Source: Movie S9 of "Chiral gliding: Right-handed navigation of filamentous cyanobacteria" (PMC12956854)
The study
The authors film the filamentous cyanobacterium Lyngbya lagerheimii, whose filaments are flexible chains of cells that glide along surfaces, can reverse direction and secrete slime. They ask how the physical surroundings affect filament shape and path, using small droplets containing filaments placed on agar, so that a fully hydrated volume borders an agar surface exposed to air.

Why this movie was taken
Most of the droplet experiments follow single filaments; this one shows a densely populated droplet. The view is from an inverted microscope, in greyscale, with no fluorescent marker; the paper describes phase contrast for its droplet experiments. Dark lines are filaments, and the large round outline in the first frame is the droplet on agar. Single panel. No clock or scale bar is visible in the two frames checked, and no frame interval is given for this movie. It is not stated whether the droplet contains xanthan gel (used in one set of experiments) or plain BG-11 medium, nor how many filaments were loaded.

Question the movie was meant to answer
When many filaments share one droplet on agar, how do they move and arrange themselves over time, relative to the droplet and to each other?

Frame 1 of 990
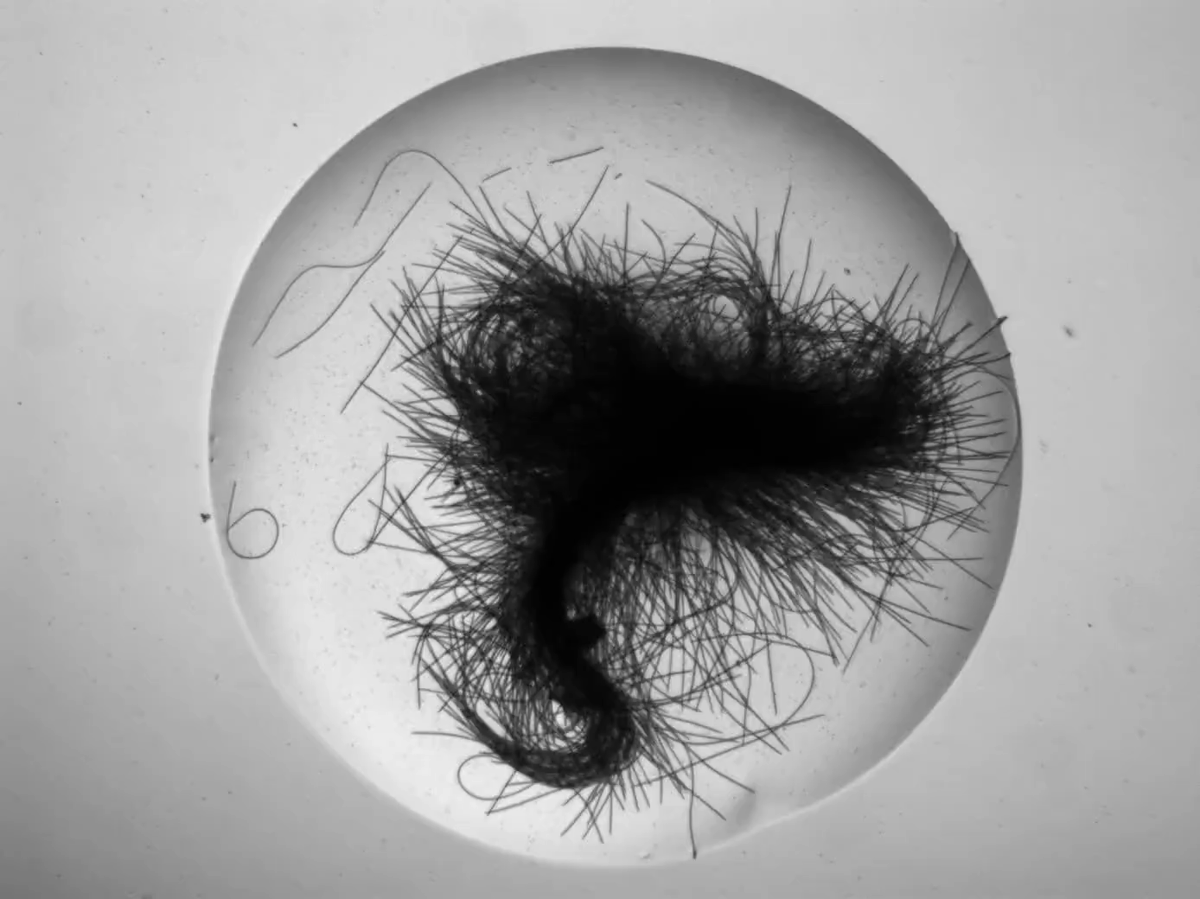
Each dark line is one Lyngbya lagerheimii filament, a flexible chain of cells that moves as a unit. Filaments of this kind glide along their long axis while secreting slime and can reverse, so either end may lead. The force that drives them needs something to push against, such as the agar, their slime or a neighbour. Bending stiffness, meanwhile, limits how tightly the chain can curve. The droplet adds a boundary: inside it filaments are fully immersed, while beyond it the agar is covered by at most a thin water film, where capillary forces could resist a filament that pushes out. The movie asks how a crowd behaves within that boundary.

At the start, most filaments are tangled in one off-centre clump, too thick for light to pass, with a hooked, bundled tail. This probably reflects how they were loaded as well as their cohesion. Around its margin, many filaments project outward, fairly straight, as expected if they are gliding out of the tangle, though one frame cannot show direction or speed. A few lie free, some curved or closed into loops, which shows how flexible the chains are. On the side nearest the clump, some already touch the droplet edge, one curves along it, and at least one tip just pokes through. Beyond that, the agar is still empty.

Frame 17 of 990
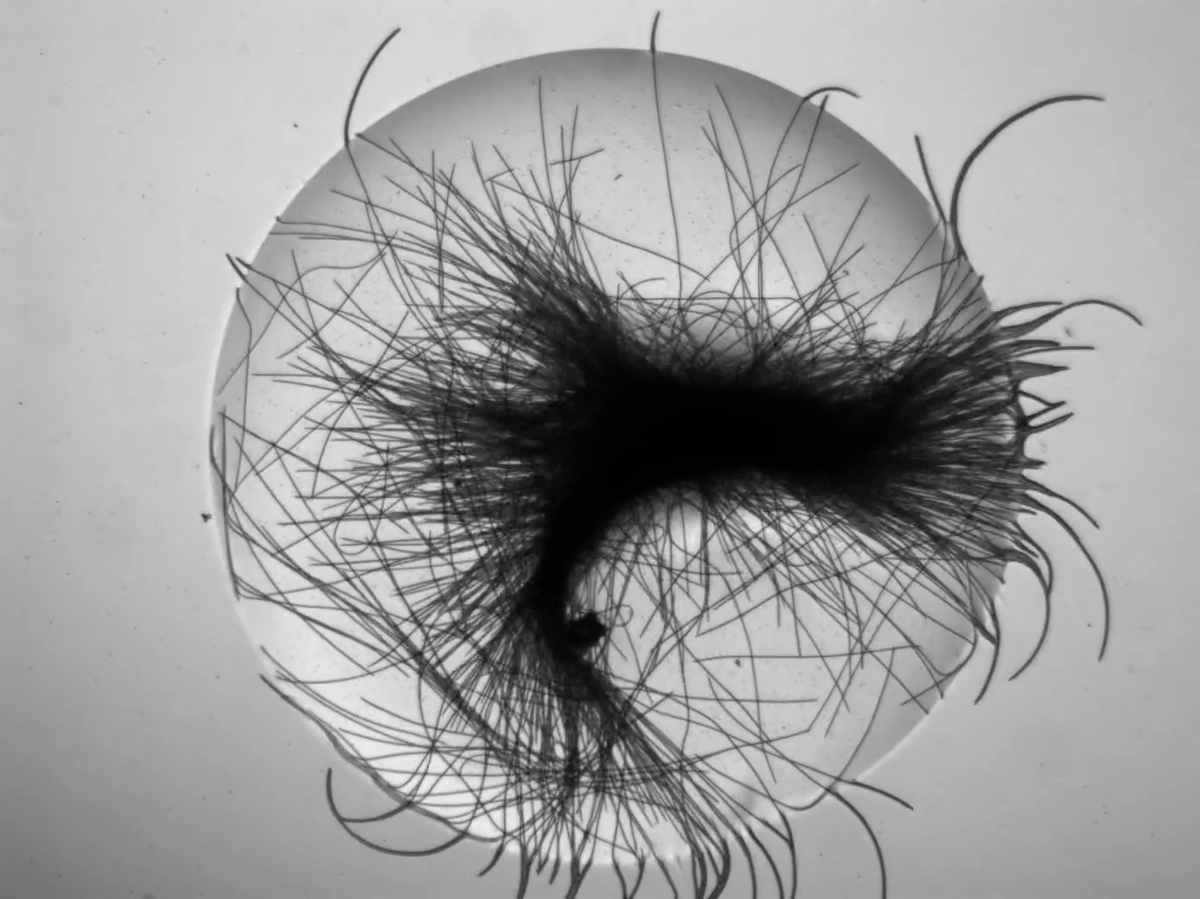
The clump is unravelling as its filaments glide out, and the droplet edge does not hold them all. The coiled lobe and hooked tail have opened into splayed fans, with neighbouring filaments roughly parallel, so active gliding probably pulls the tangle apart along its own strands. Filaments first cross onto the agar mainly where the clump lies closest to the edge, then at many other points, which fits simple travel distance.

Capillarity resists but does not stop them: some filaments follow the edge on the far side, while crowded exits draw it into small points, as expected if water clings to each emerging filament. Filaments that are nearly straight inside bend into arcs outside, so the change is probably imposed by the thin-film surface, through friction or capillary drag. Most long arcs turn clockwise in this view. A shared handedness could arise if filaments rotate about their axis as they glide and so roll sideways on agar, but rotation is not resolved here.

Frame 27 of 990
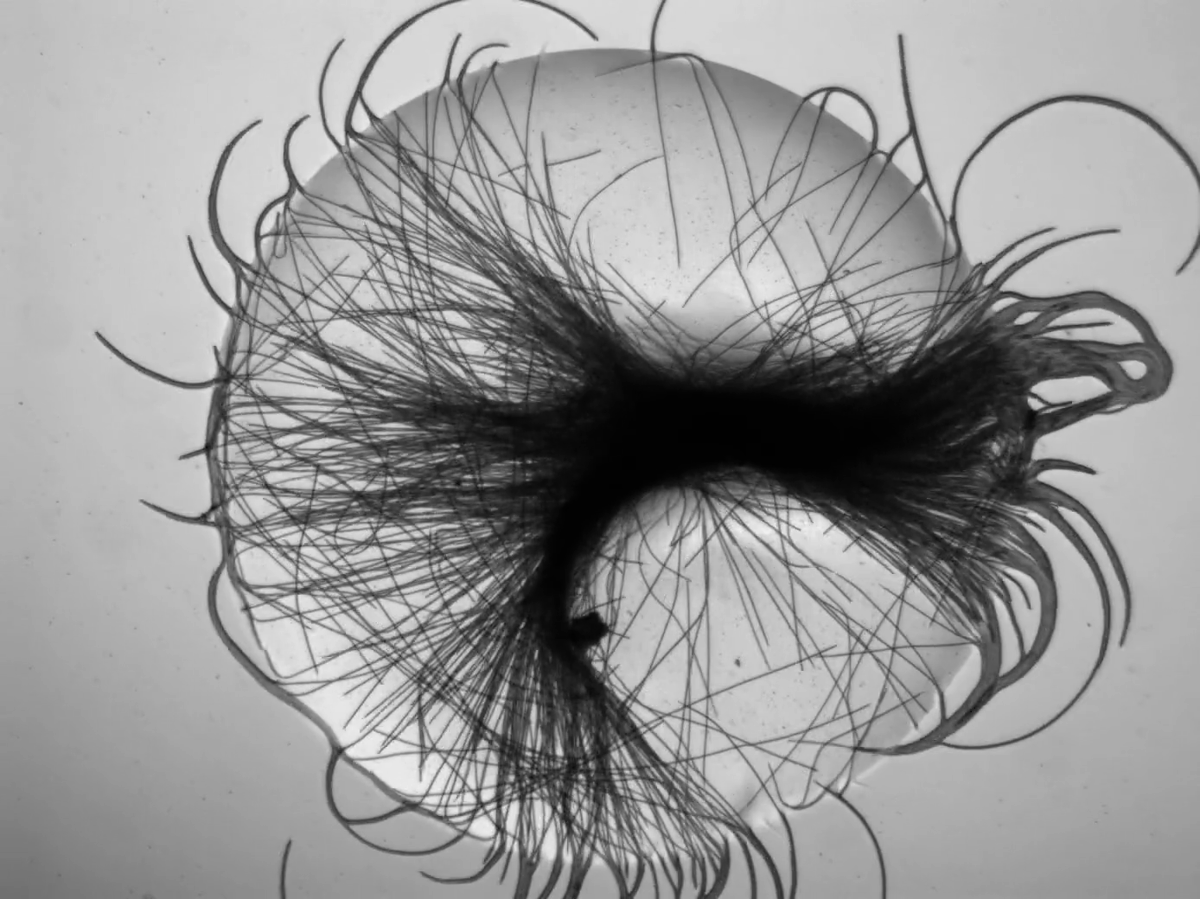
The pioneers' paths on the agar are becoming shared tracks. Beside the clump, arcs that began as one or a few filaments thicken into broad bands while largely keeping their course, so later filaments are probably gliding along them. Slime and a wetted track could guide these followers, and capillary attraction between wet filaments would hold them together; the frames cannot separate the two. Where an arc met a neighbouring strand, the two joined and thickened, enclosing bare agar in loops.

Filaments also now leave the far side in numbers, supporting travel distance as the reason they were later. Their arcs mostly turn clockwise as well, all around the droplet, which argues against a one-directional flow or tilt and favours a handedness in gliding itself. This curvature carries some filaments back to the droplet edge, so leaving need not mean dispersing. Inside, the fans lengthen and stay fairly straight while the dense core persists as a reservoir.

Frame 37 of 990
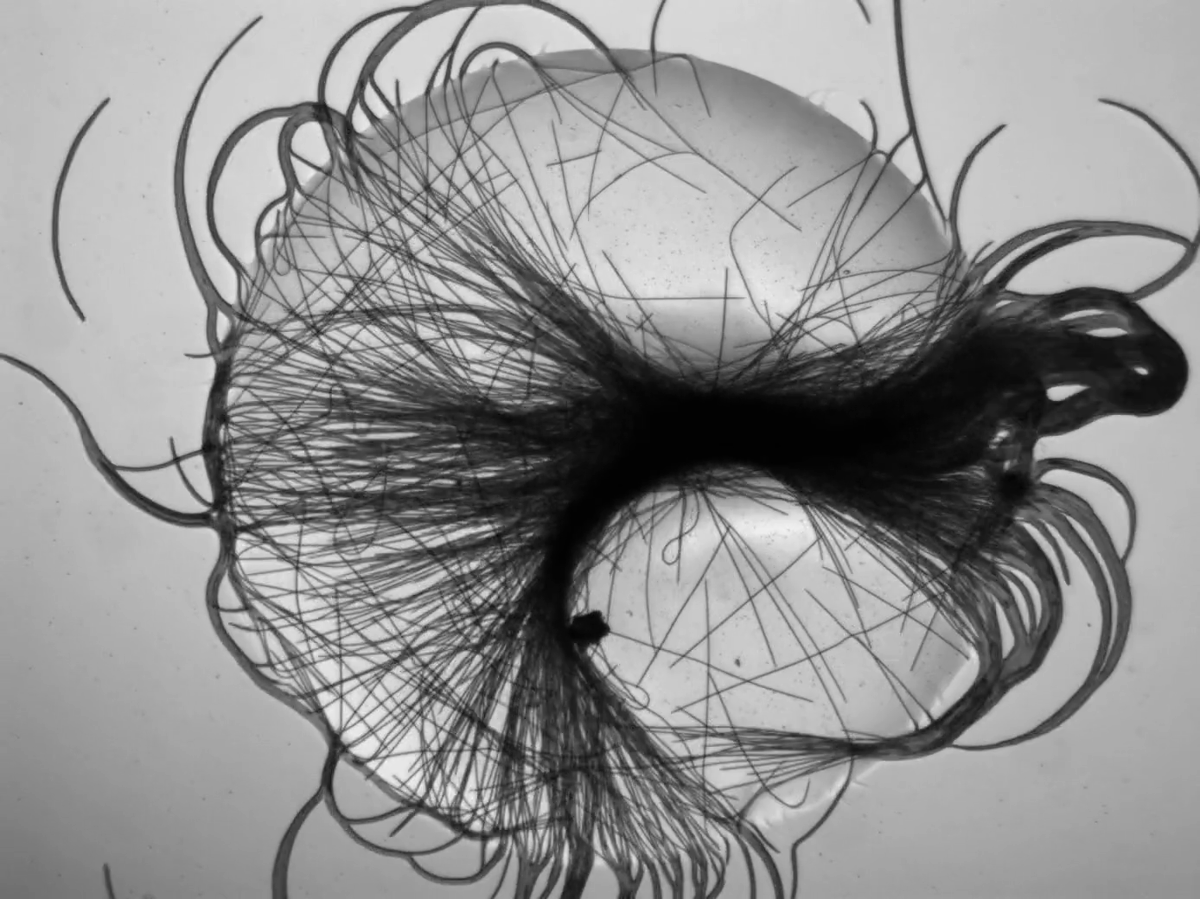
Filaments are now re-entering the droplet, and this reverses what happened on exit. Beside the clump, a thick curved band meets the edge again, and its filaments splay inside into a brush of nearly straight strands. Bundling and curvature thus both relax on immersion, supporting the idea that the thin-film surface imposes them, with capillarity probably holding the bundle together.

On the agar, traffic keeps reinforcing existing routes: the looped band by the clump darkens and its gaps shrink as more filaments pack in. On one large arc, the leader's tail has moved on, yet a follower takes nearly the same path across a gap. Contact with the leader cannot explain that, so a slime or wetted track, or simply a shared turning tendency, is likelier there.

On the far side, one filament has left the droplet completely and glides on alone, still curving clockwise. A neighbouring strand bends the other way farther out, so the handedness is a bias, not a rule.

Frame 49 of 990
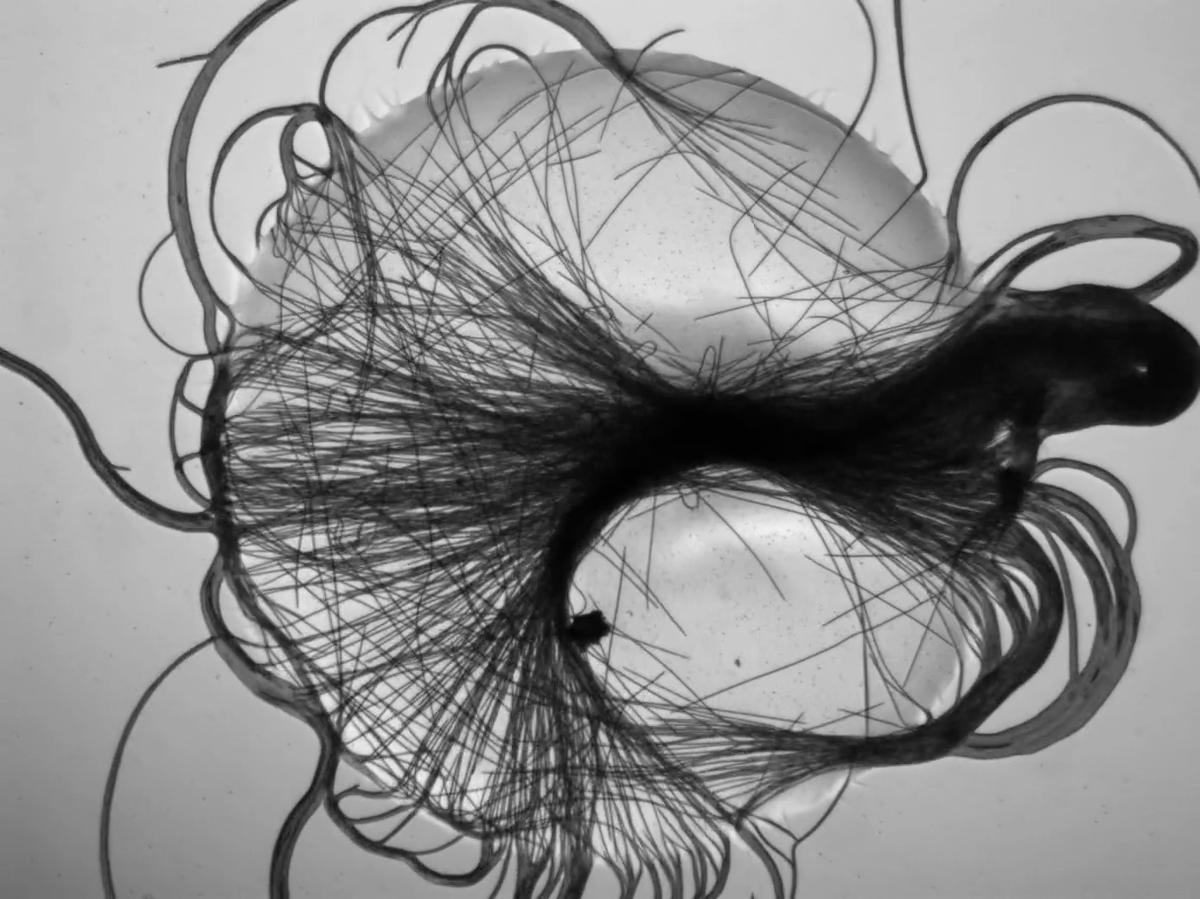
Recapture now begins to work against escape, although escape still dominates: the area of agar covered by filaments grows by about a third. The far-side loner kept gliding clockwise until it met a large arcing band and merged, leaving only its tail free. Another filament, arriving from farther out on the agar, curved clockwise back to the droplet's rim. Turning bias thus probably returns filaments, and capillary attraction or shared slime holds them once they touch.

Beside the clump, the loops have nearly fused into one solid lobe. Because its outer margin also advanced, arriving filaments must be packing in; drawing together alone would not enlarge it. Nearby, a short strand glided across a gap and joined the next arc, while the thin outer arc widened into a broad, fairly even sheet, probably filaments lying side by side. Darker streaks within it may be filaments stacking into a second layer.

A second band now re-enters at another point on the rim and splays into nearly straight strands, so relaxation on immersion is not peculiar to the first site.

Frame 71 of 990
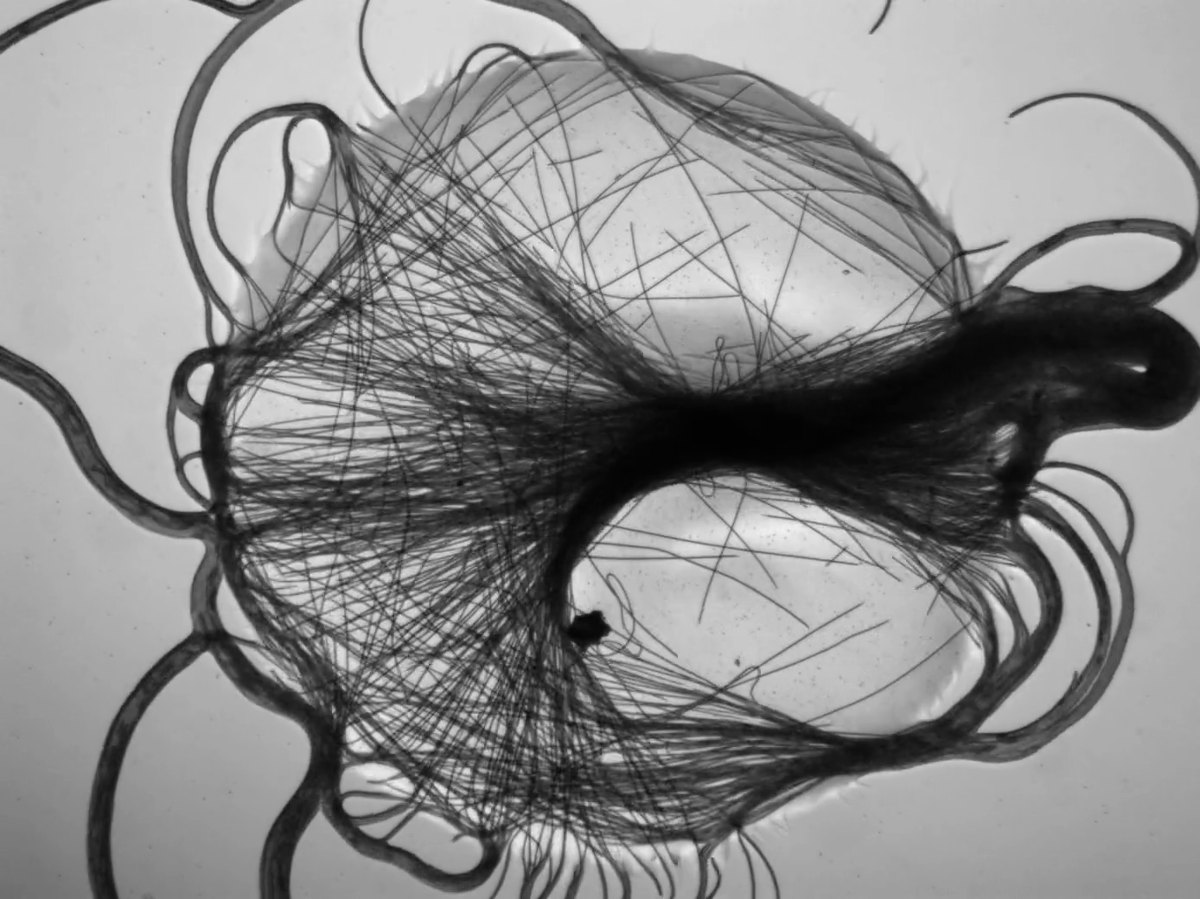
Traffic is now being redistributed: returning filaments mix with the outgoing fan while routes outside grow or drain. The band re-entering on the clump side sends many more strands across the lower droplet. Strands also splay inward from the far rim band, turning radial fans into a crossing mesh. Most immersed filaments cross without bundling, which further supports thin-film capillarity as the main binder outside.

A track's thickness reflects recent supply. On the far side, a thin clockwise arc has become a thick band, while the broad outer sheets beside the clump have narrowed, probably because filaments are moving on into the droplet faster than new ones arrive. The clump-side lobe escapes this draining for now: it closes its remaining side gaps and stays one solid, dark mass around a tiny opening. Escape continues too: one arc has lost its hold on the rim, and its tail follows the track clockwise.

Near the dark particle, an immersed filament bows into a growing hairpin, probably buckling as its cells keep pushing against a blocked or held end.

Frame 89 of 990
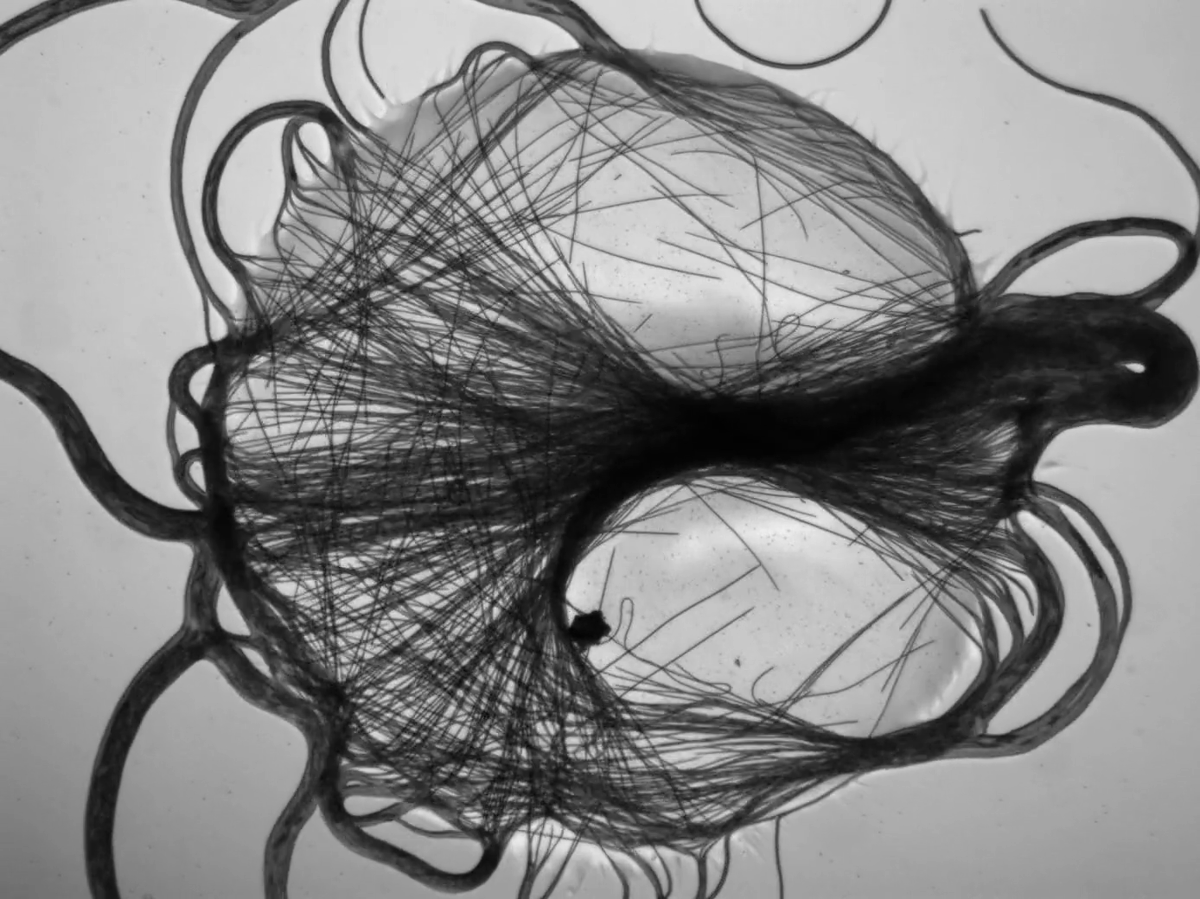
Gliding direction proves reversible, and old tracks guide without confining. Beyond the clump, the arc that had left the rim glides on until only its rear part is in view; then that rear end becomes the leader, comes back a short way and veers off the old arc, clockwise for its new direction. One reversal explains this, though a neighbour could have taken over. If it is one filament, either end can lead and both ends turn the same way, as expected if the handedness lies in gliding itself. Any slime left on the first path did not dictate the second.

Another filament arrives on the agar, swings clockwise near the droplet and turns away again, so the turning bias recaptures filaments only if their arc meets the rim or a band.

Supply keeps shifting: a far-side loop thickens from a thin strand into a band while the adjacent outer arc thins. Beside the clump, the outermost arc drains as its tail follows into the shared band, and the hooked lobe starts to lose filaments, becoming slightly more transparent. Inside, the mesh gets denser and more crossed. The hairpins near the particle straighten within a few frames and a new one forms in their place, so each buckle is short-lived but its cause persists.

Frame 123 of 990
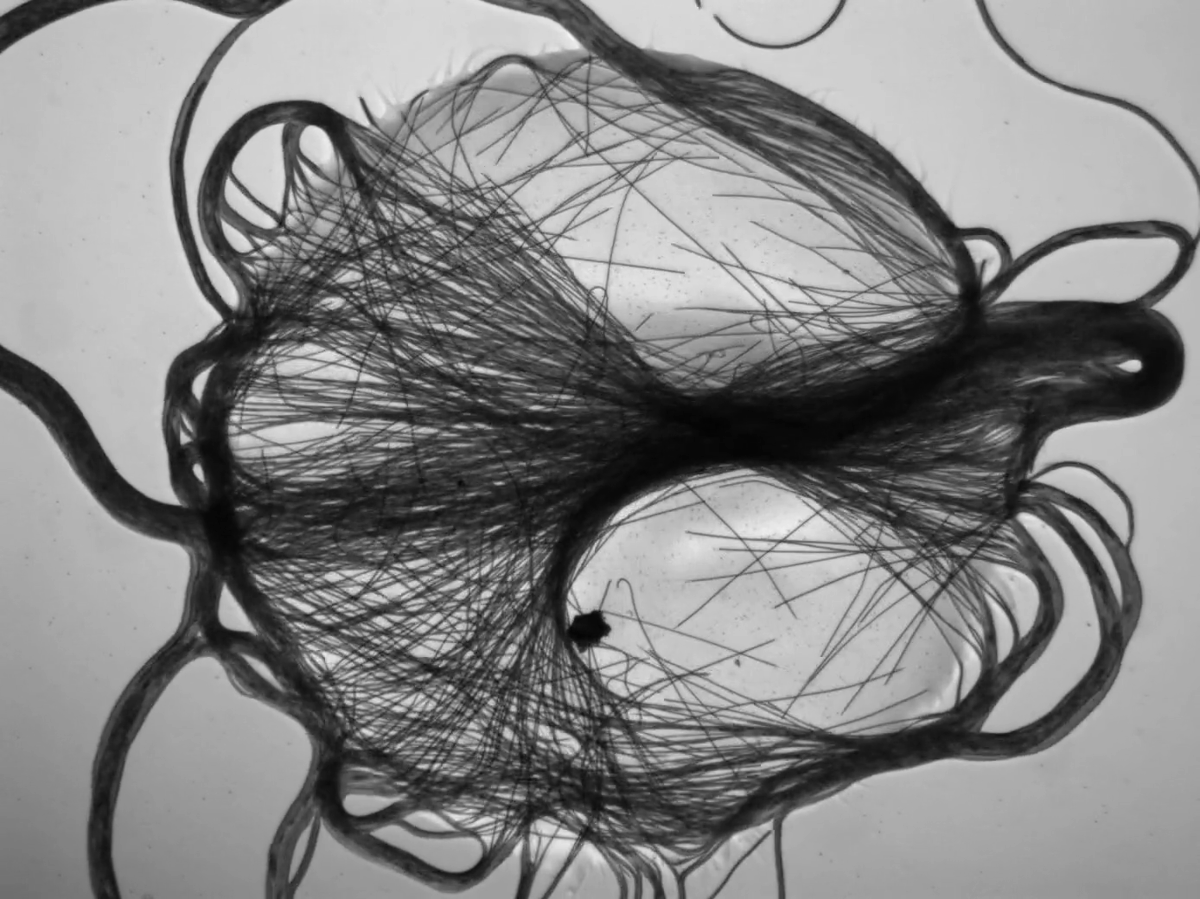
The immersed mesh is sorting itself into aligned bundles. In the far-side fan, the strands running across the spokes thin out and the rest gather into radial bundles, leaving clear lens-shaped gaps between them; one flank of the fan also sharpens into a nearly straight border. This tempers my earlier view that filaments bind mainly outside. Under water, where capillarity cannot act between them, filaments sharing a direction probably align by collision, stick through slime, or are drawn taut between core and rim bands. Crossing filaments may have left or turned into line; the frames do not separate these.

Outside, routes are still being captured. On the far side, strands emerge inside a loop and join its band as cross-bridges. Beside the clump, a new free tip curves clockwise and merges with the outer arc, and another filament forms a small clockwise loop at the rim. The hooked lobe's outer margin draws back slightly, consistent with continued draining or tension from the core.

